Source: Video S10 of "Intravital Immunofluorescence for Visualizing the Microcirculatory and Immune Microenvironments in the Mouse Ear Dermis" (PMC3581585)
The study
The authors surgically expose the dorsal ear dermis of living, anaesthetised mice, stain it in place with antibodies, and film cells, vessels and matrix with a wide-field fluorescence stereomicroscope (no optical sectioning).

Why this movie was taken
It is the condition without anaphylatoxin, paired with a movie of tissue stimulated with complement-activated serum, to assess the effects of surgery and staining themselves. A wild-type mouse received blood from a ubiquitin-EGFP mouse by i.v. transfusion; green is EGFP, carried by about 25% of leukocytes (donor erythrocytes are also fluorescent). The caption gives Lyve1 (lymphatic marker) as white and collagen IV (basement membrane, around blood and lymphatic vessels and other structures) as red; from the frames this assignment might be reversed, so treat it as unsure. Single panel. The printed clock runs from 18:15:44 to 22:22:15 (about 247 min, 115 frames, on average about 2 min apart); the caption states 285 min. Scale bar 50 µm.

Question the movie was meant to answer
What do the green cells do over several hours in stained, unstimulated dermis, and where are they relative to the vessels?

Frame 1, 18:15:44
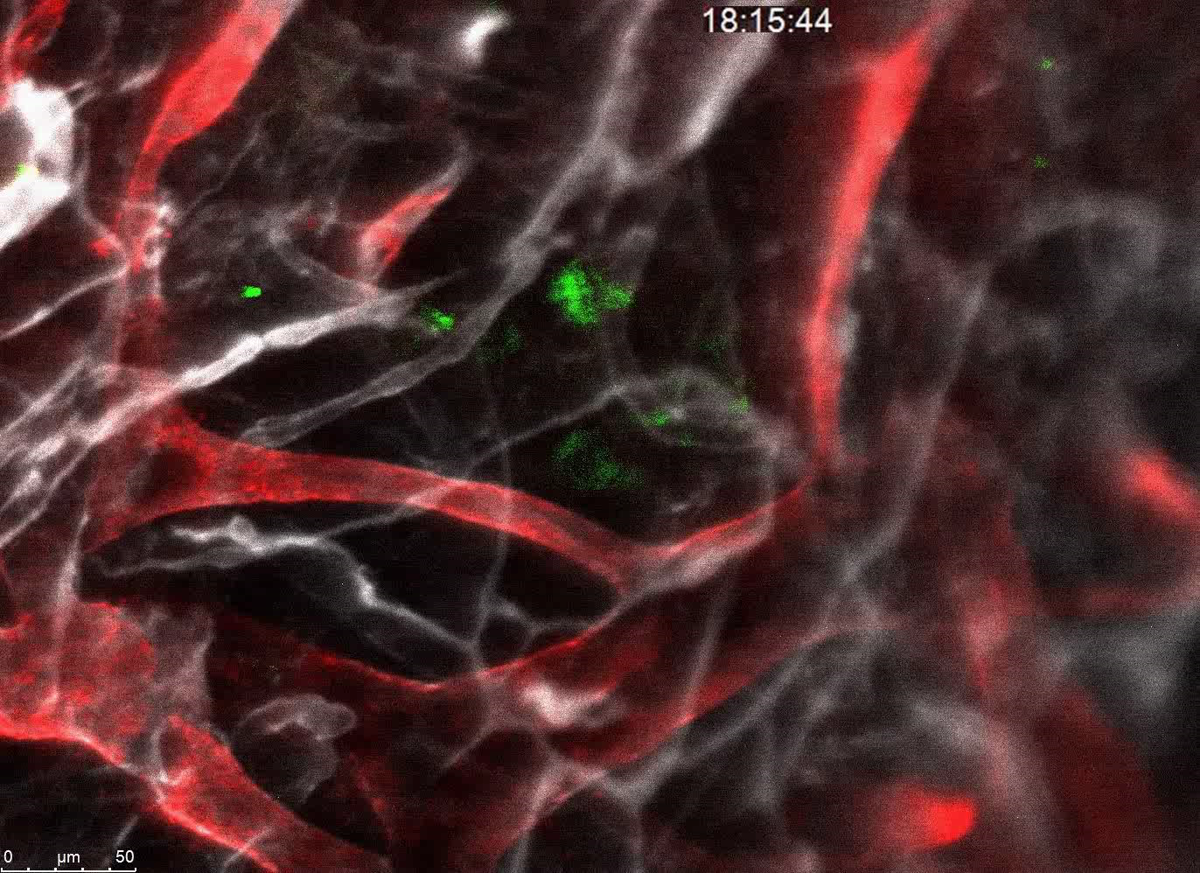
The ear dermis is a loose matrix threaded by two vessel systems: blood capillaries and venules, wrapped in collagen IV basement membrane, deliver leukocytes, while Lyve1-bearing lymphatic capillaries drain fluid and carry away cells that have crossed the tissue. One marker outlines broad, branching vessels of uneven calibre, roughly 20–45 µm across, a form that suits initial lymphatics. The other outlines narrower tubes and fine strands, as expected of collagen IV around capillaries and other structures. Judged by shape, the caption's marker assignment is probably reversed.

In resting skin few leukocytes leave the blood. Surgery and antibody staining could change that by injuring tissue and activating endothelium, so this movie asks how much recruitment the preparation provokes without added anaphylatoxin.

At the start, EGFP cells are sparse. One compact cell and a larger, irregular clump, probably several cells, lie in the matrix spaces between the broad vessels, with dimmer, diffuse patches nearby that are probably cells out of focus. Another signal overlaps a strongly stained tube, but without optical sectioning it could be inside, above or below it. The clump may already be extravasated leukocytes, though leaked donor erythrocytes are possible, and most leukocytes carry no label. One frame cannot show whether any are migrating.

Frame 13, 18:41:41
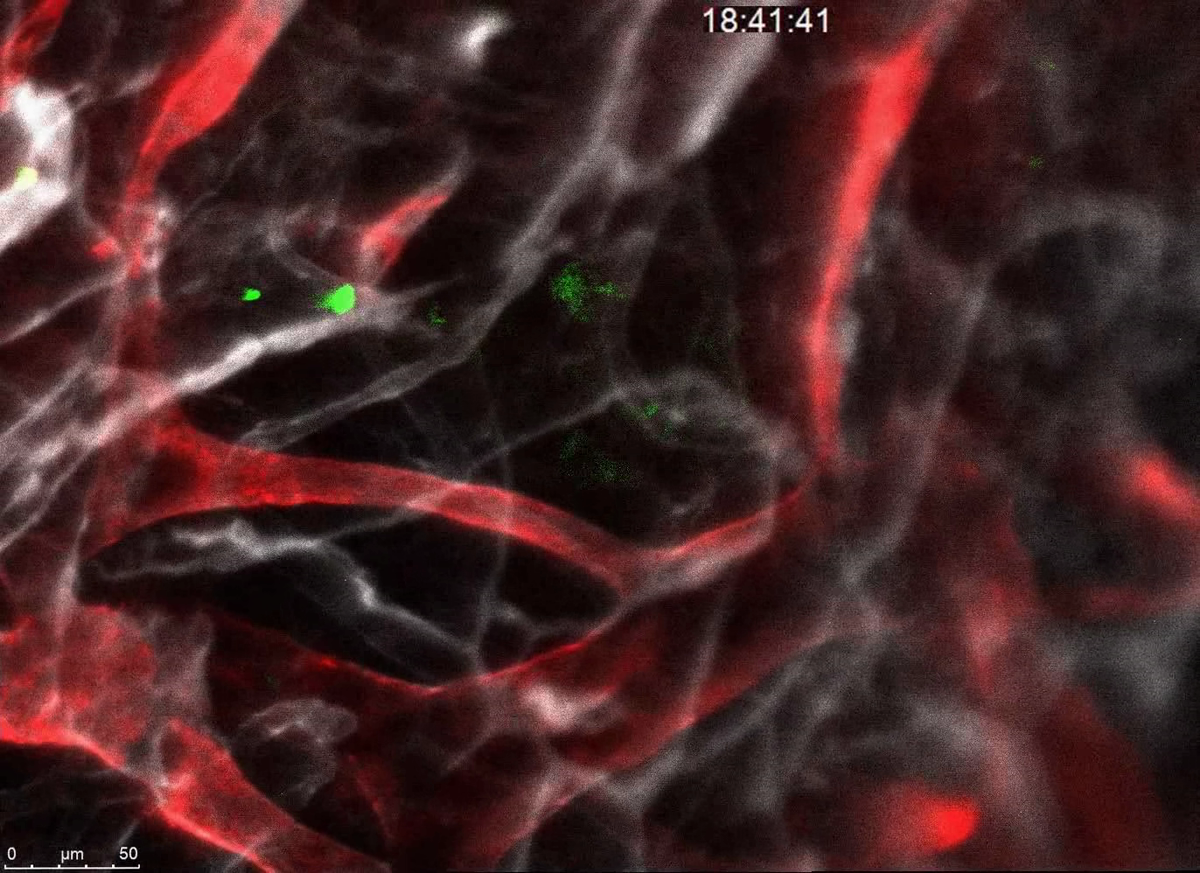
A leukocyte has probably been carried in, or has drifted in, rather than crawled here. An intensely EGFP-positive, rounded cell about 13 µm across, absent two minutes earlier, lies at 18:41 on a narrow tube probably outlined by collagen IV, beside a blunt segment of the broader vessel type. Such abrupt arrival, with no visible approach through the matrix, fits a blood-borne cell pausing in a capillary, but a cell rising from deeper tissue or floating over the exposed surface would look the same. One frame cannot show whether it has adhered, nor whether it is inside the tube, against its outer wall or above it.

The earlier EGFP-positive objects behave differently. The clump stays in place and has lost about 70% of its signal since 18:15, and the diffuse patches fade at unequal rates, suggesting non-migrating cells or debris losing EGFP, with some bleaching or focus change possible. This weakens the idea that the clump is active extravasated leukocytes. The compact object, only about 5–8 µm, neither moves nor dims noticeably and may be a trapped erythrocyte or cell fragment. So far, the preparation has provoked little visible recruitment: one arrival in 26 minutes.

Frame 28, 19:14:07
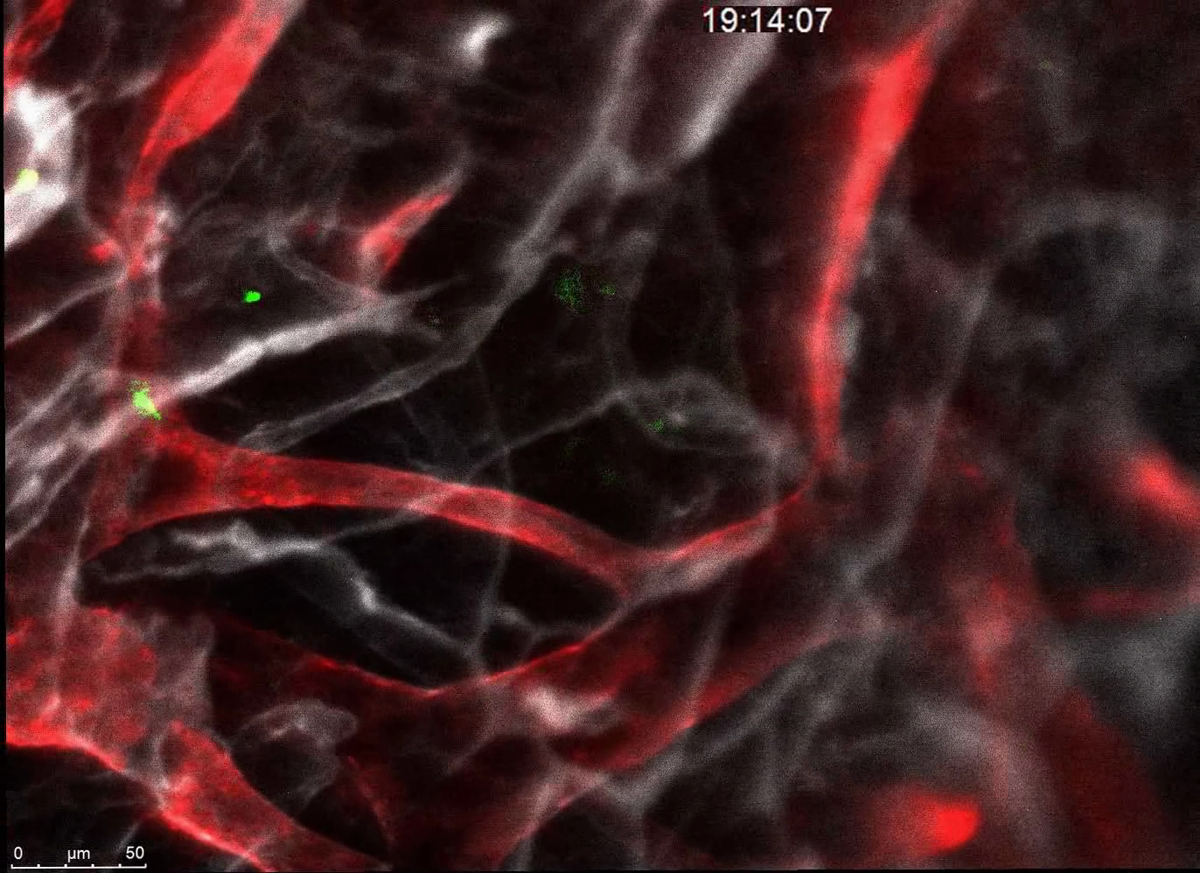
Most EGFP cells pass through within minutes, while one stays and creeps slowly. The bright rounded cell of 18:41 is already gone by 18:43, so it paused for less than about 4 minutes and did not adhere lastingly. Other bright, sharp-edged cells also appear in a single frame each, at 18:56 over a broad vessel and at 19:07 at that vessel's edge about 10 µm away. They are probably blood-borne cells pausing, but cells loosened by surgery and drifting over the exposed surface would flash in the same way.

At 18:52 another rounded cell lies on a narrow tube near the field's edge. By 18:54 a similar rounded cell, about 22 µm on, touches a dimmer, irregular cell near where narrow tubes cross a broad vessel, and by 18:56 only the irregular cell remains. It might be a brief contact between two cells, or one cell changing shape. The irregular cell moves about 13 µm from 18:58 to 19:03, nearly halts until 19:07, then shifts some 12 µm and becomes elongated, about 18 by 9 µm with a pointed end, by 19:14. Pausing, turning and changing shape suggest active crawling rather than passive flow. Whether it crawls on endothelium or in adjacent matrix is unresolved, so neither extravasation nor lymphatic entry is shown.

The compact object stays put, and the older patches keep fading. Accumulation remains minimal.

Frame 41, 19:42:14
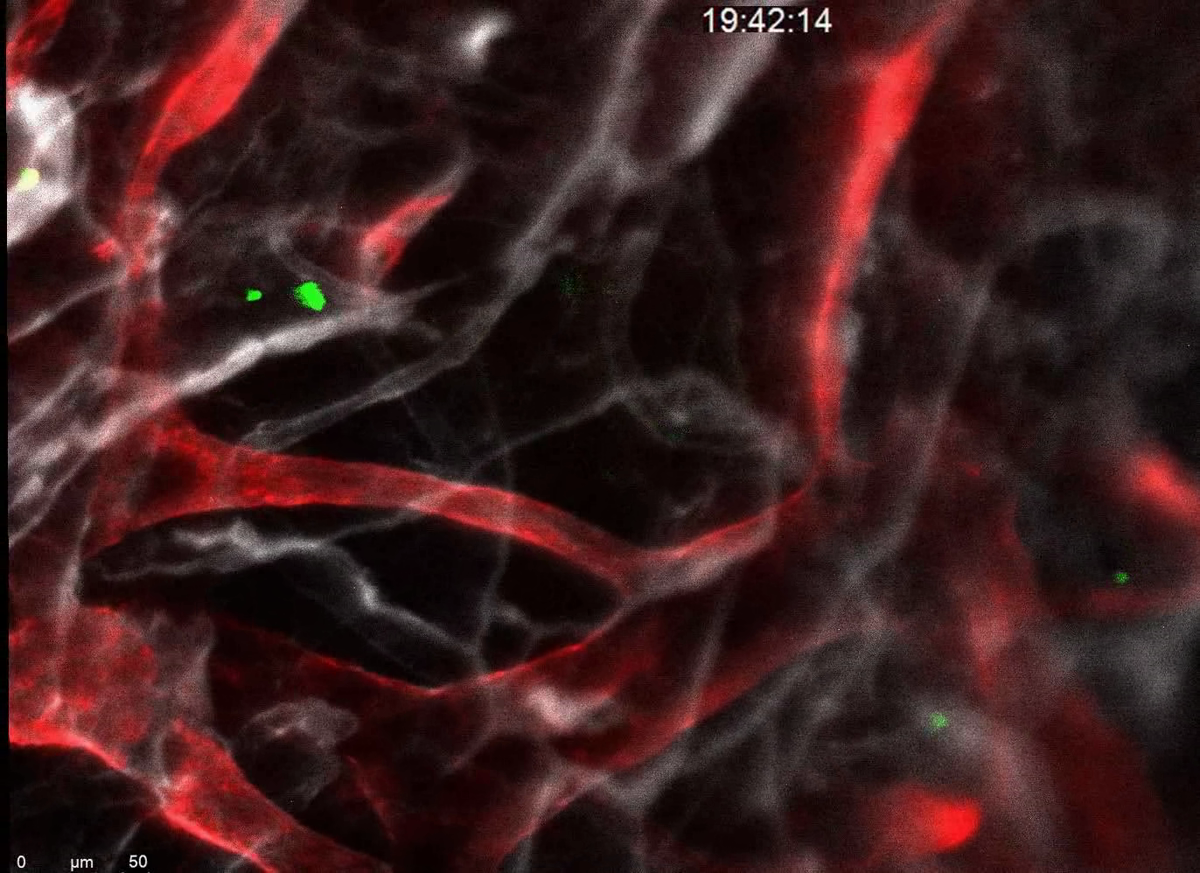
The leukocyte is now migrating through the perivascular matrix, which favours interstitial crawling over movement along endothelium. It hesitates where the narrow tubes cross the broad vessel until about 19:22, then moves along a strongly stained narrow tube. By 19:33 it lies in the unstained space beside that tube, by 19:37 it overlaps the tube again, and by 19:42 it is on the other side. A cell carried or confined inside the tube could not take this path, so it probably passes over or under. After 19:22 it averages nearly 5 µm/min, with steps of about 3–9 µm/min and a changing direction and outline, as expected of amoeboid migration; EGFP cannot identify the leukocyte type. It brightens on leaving the crossing, probably by rising into focus. Extravasation itself was not resolved.

Another bright cell touches a broad vessel's edge at 19:18 and is gone by 19:20. Two small, dim signals have appeared across the field and persist, but neither shows clear migration. The old clump has nearly faded away. One active migrant is still not accumulation.

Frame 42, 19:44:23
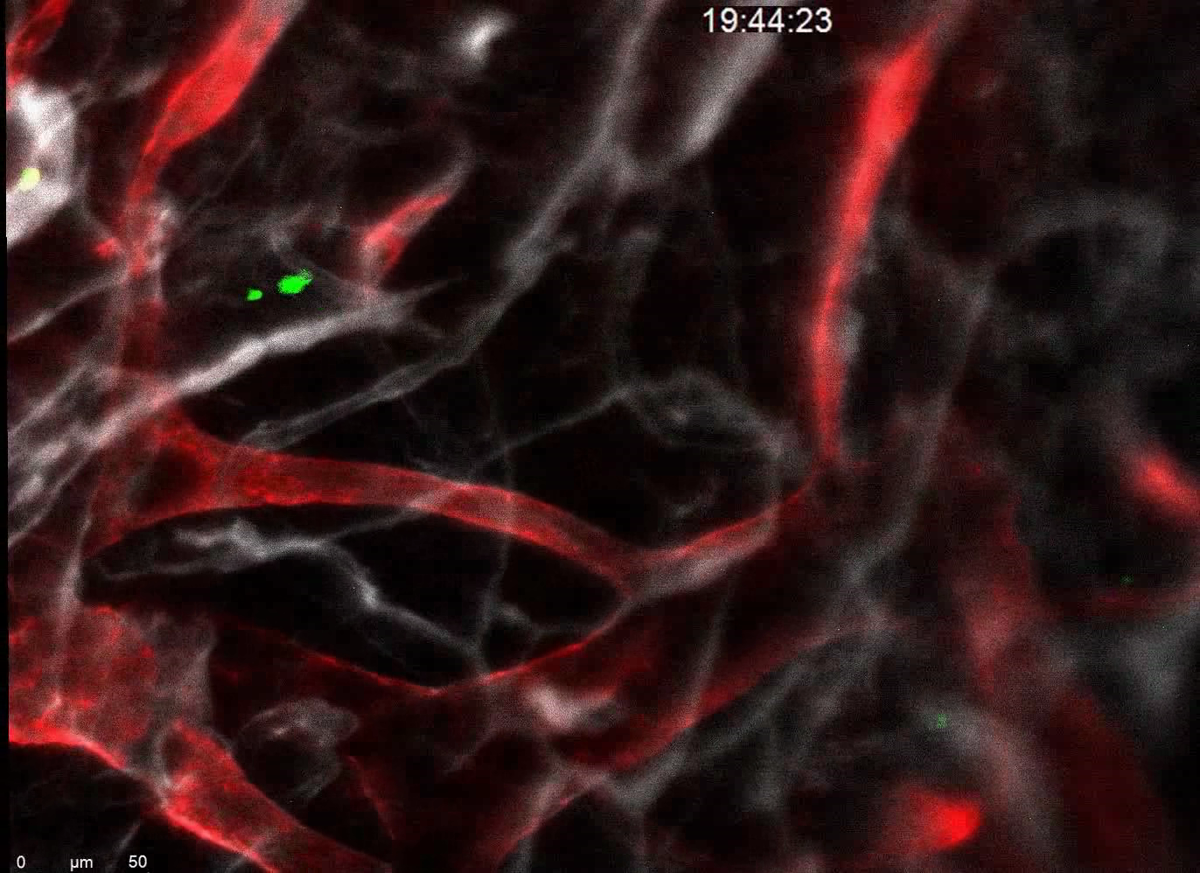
The leukocyte keeps migrating and now moves farther from the strongly stained narrow tube it crossed, which supports interstitial crawling over transport inside the vessel. It advances about 8 µm in 2 minutes, just under 4 µm/min and within its earlier range, so nothing suggests a sudden stimulus. Its body changes from a compact oval to a longer, narrower form, about 15 by 9 µm, with a ragged end pointing away from the compact object and touching a fainter tube. Such reshaping fits amoeboid motility, in which actin pushes out the front and myosin contracts the rear, though neither is labelled.

The step brings the cell closer to the stationary compact object, narrowing the gap from about 12 to 6 µm. If that object is debris or a trapped erythrocyte, it could attract a phagocyte, but one step cannot separate attraction from chance.

The two dim signals across the field weaken together, as does the vessel staining, so a slight focus or exposure change is likelier than departure. No new EGFP cell clearly arrives.

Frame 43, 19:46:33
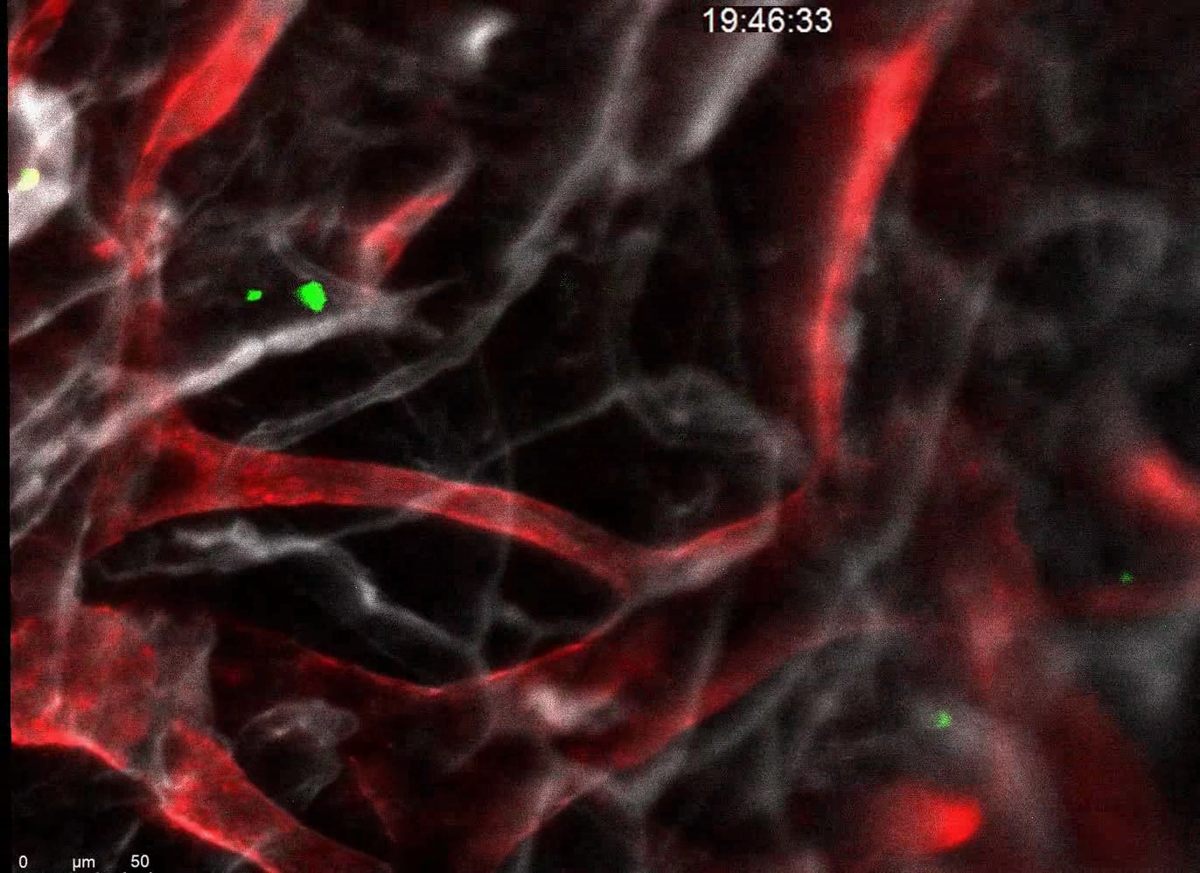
The leukocyte reverses course, turning away from the compact object and back toward the strongly stained narrow tube, where it stops just short of the wall, almost exactly where it lay at 19:42. It covers about 8 µm in a little over 2 minutes, again just under 4 µm/min, so its direction changes but its pace does not. Its elongated body rounds up to about 12 µm across, as expected if the old front is withdrawn before a new one forms. The ragged end may have been a developing protrusion rather than a rear, but the cell did not travel straight along it.

The gap to the stationary compact object reopens from about 6 to 12 µm, which weakens my suggestion of phagocyte attraction: the approach looks more like exploratory wandering around the vessel than chemotaxis to that target.

The two dim signals across the field brighten again in place, supporting a focus or exposure change rather than cell departure. No new EGFP cell clearly arrives.

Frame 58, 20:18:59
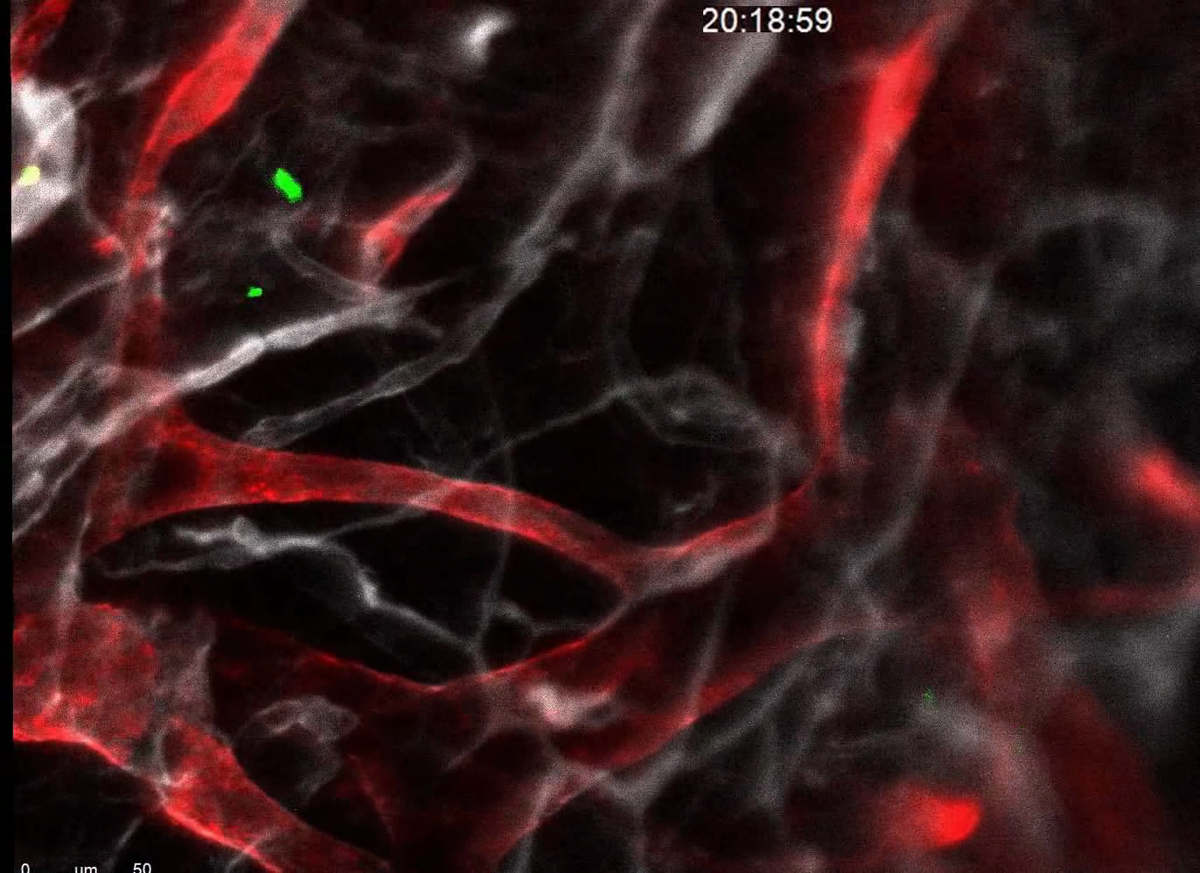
The leukocyte alternates between roaming and local probing, still as an interstitial migrant. From 19:46 to 19:50 it reaches the blunt base of the broad vessel segment, passes along its side by 19:57, and crosses open matrix by 20:03, averaging nearly 5 µm/min with one burst of about 9 µm/min. This matches the 4–5 µm/min average of dendritic and T cells in resting skin (PMC8161367), though EGFP cannot name the cell. It then slows to about 2 µm/min, changing shape more than position until 20:12, before turning back toward the vessels. It ends only about 42 µm from its start after a path of about 115 µm. This wandering, and its departure from the compact object, further weaken phagocyte attraction.

At 20:03 the cell is stretched to about 20 µm, with two lobes joined by a narrow waist, probably because it is squeezing through a matrix gap while the rear lags. Contact with the broad segment leads to no visible entry; if that vessel is lymphatic, touching alone does not commit the cell to drainage.

Two other bright cells flash by in single frames, one in matrix beside a narrow tube at 20:06 and one beside a broad vessel at 20:08. The second is sharp where the vessels around it are blurred, so it lies at a different depth, perhaps loose above the tissue. One of the two dim signals is lost after 20:08 and the other drifts about 10 µm; a new dim signal appears by 20:10 beside another broad vessel, more than 60 µm from the lost one.

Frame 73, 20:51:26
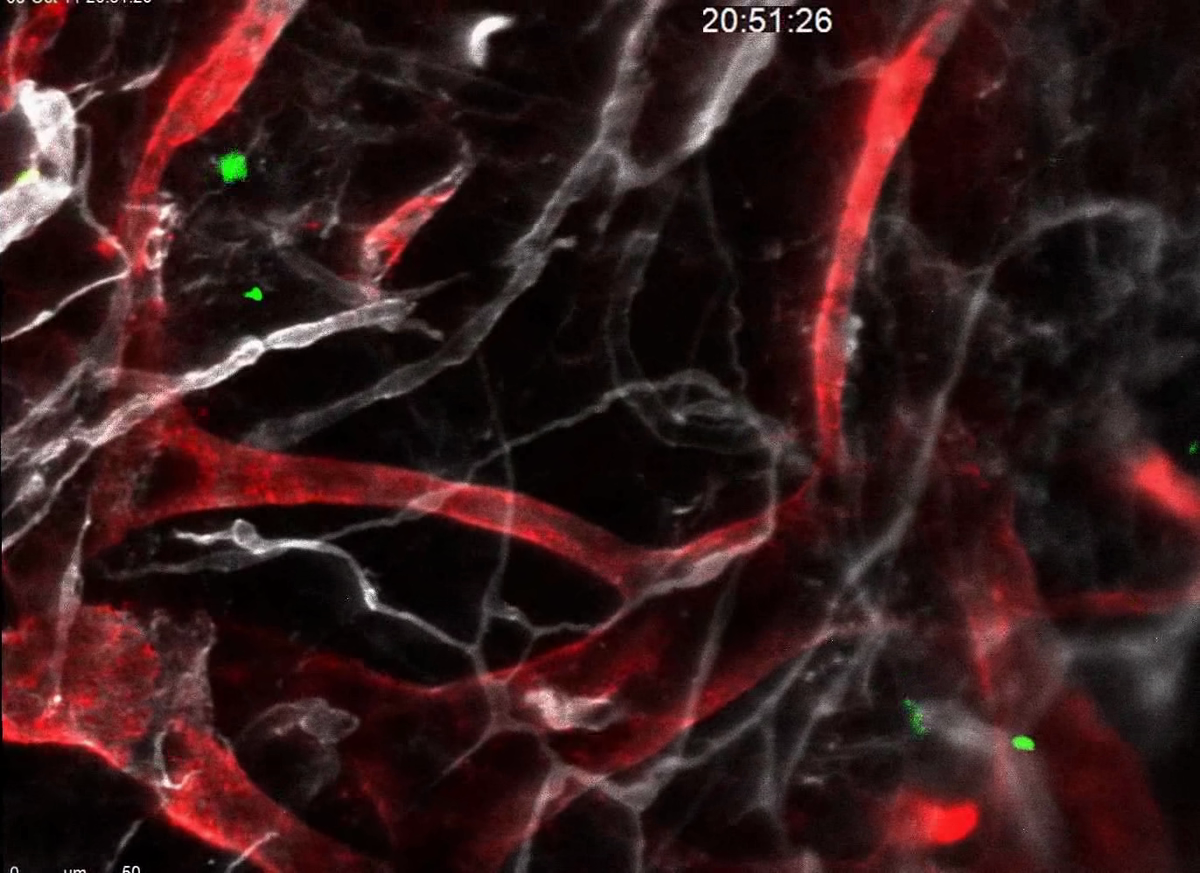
The main leukocyte now moves at less than half its earlier roaming pace, averaging about 1.6 µm/min, and spends the first half of the interval going almost nowhere before creeping toward the neighbouring broad vessel. It drifts about 6 µm back by 20:25. By 20:29 its compact body trails a thin, dim process, stretching the cell to about 30 µm, and this process is gone by 20:34. This fits a rear caught on matrix and then pulled in by contraction, though an exploratory protrusion is possible. From 20:34 to 20:47 it nets roughly 2 µm/min, then rounds up to about 12 µm, still short of the vessel wall. The pause, reversal and rounding suggest local searching without a strong directional cue.

Across the field, a second EGFP cell is now motile. From 20:23 it brightens, changes outline and shifts back and forth around the blunt tip of a small tube, about 3 µm/min with little net progress. Tissue detail sharpens during this interval, so it may have been moving unseen before. The signal that appeared beside a broad vessel at 20:10 becomes a bright, compact object (about 9 by 7 µm) at 20:36, dims at 20:40 and is bright again from 20:47, moving little. Such flicker fits shifts in depth or focus. The original compact object stays put. Recruitment remains sparse.

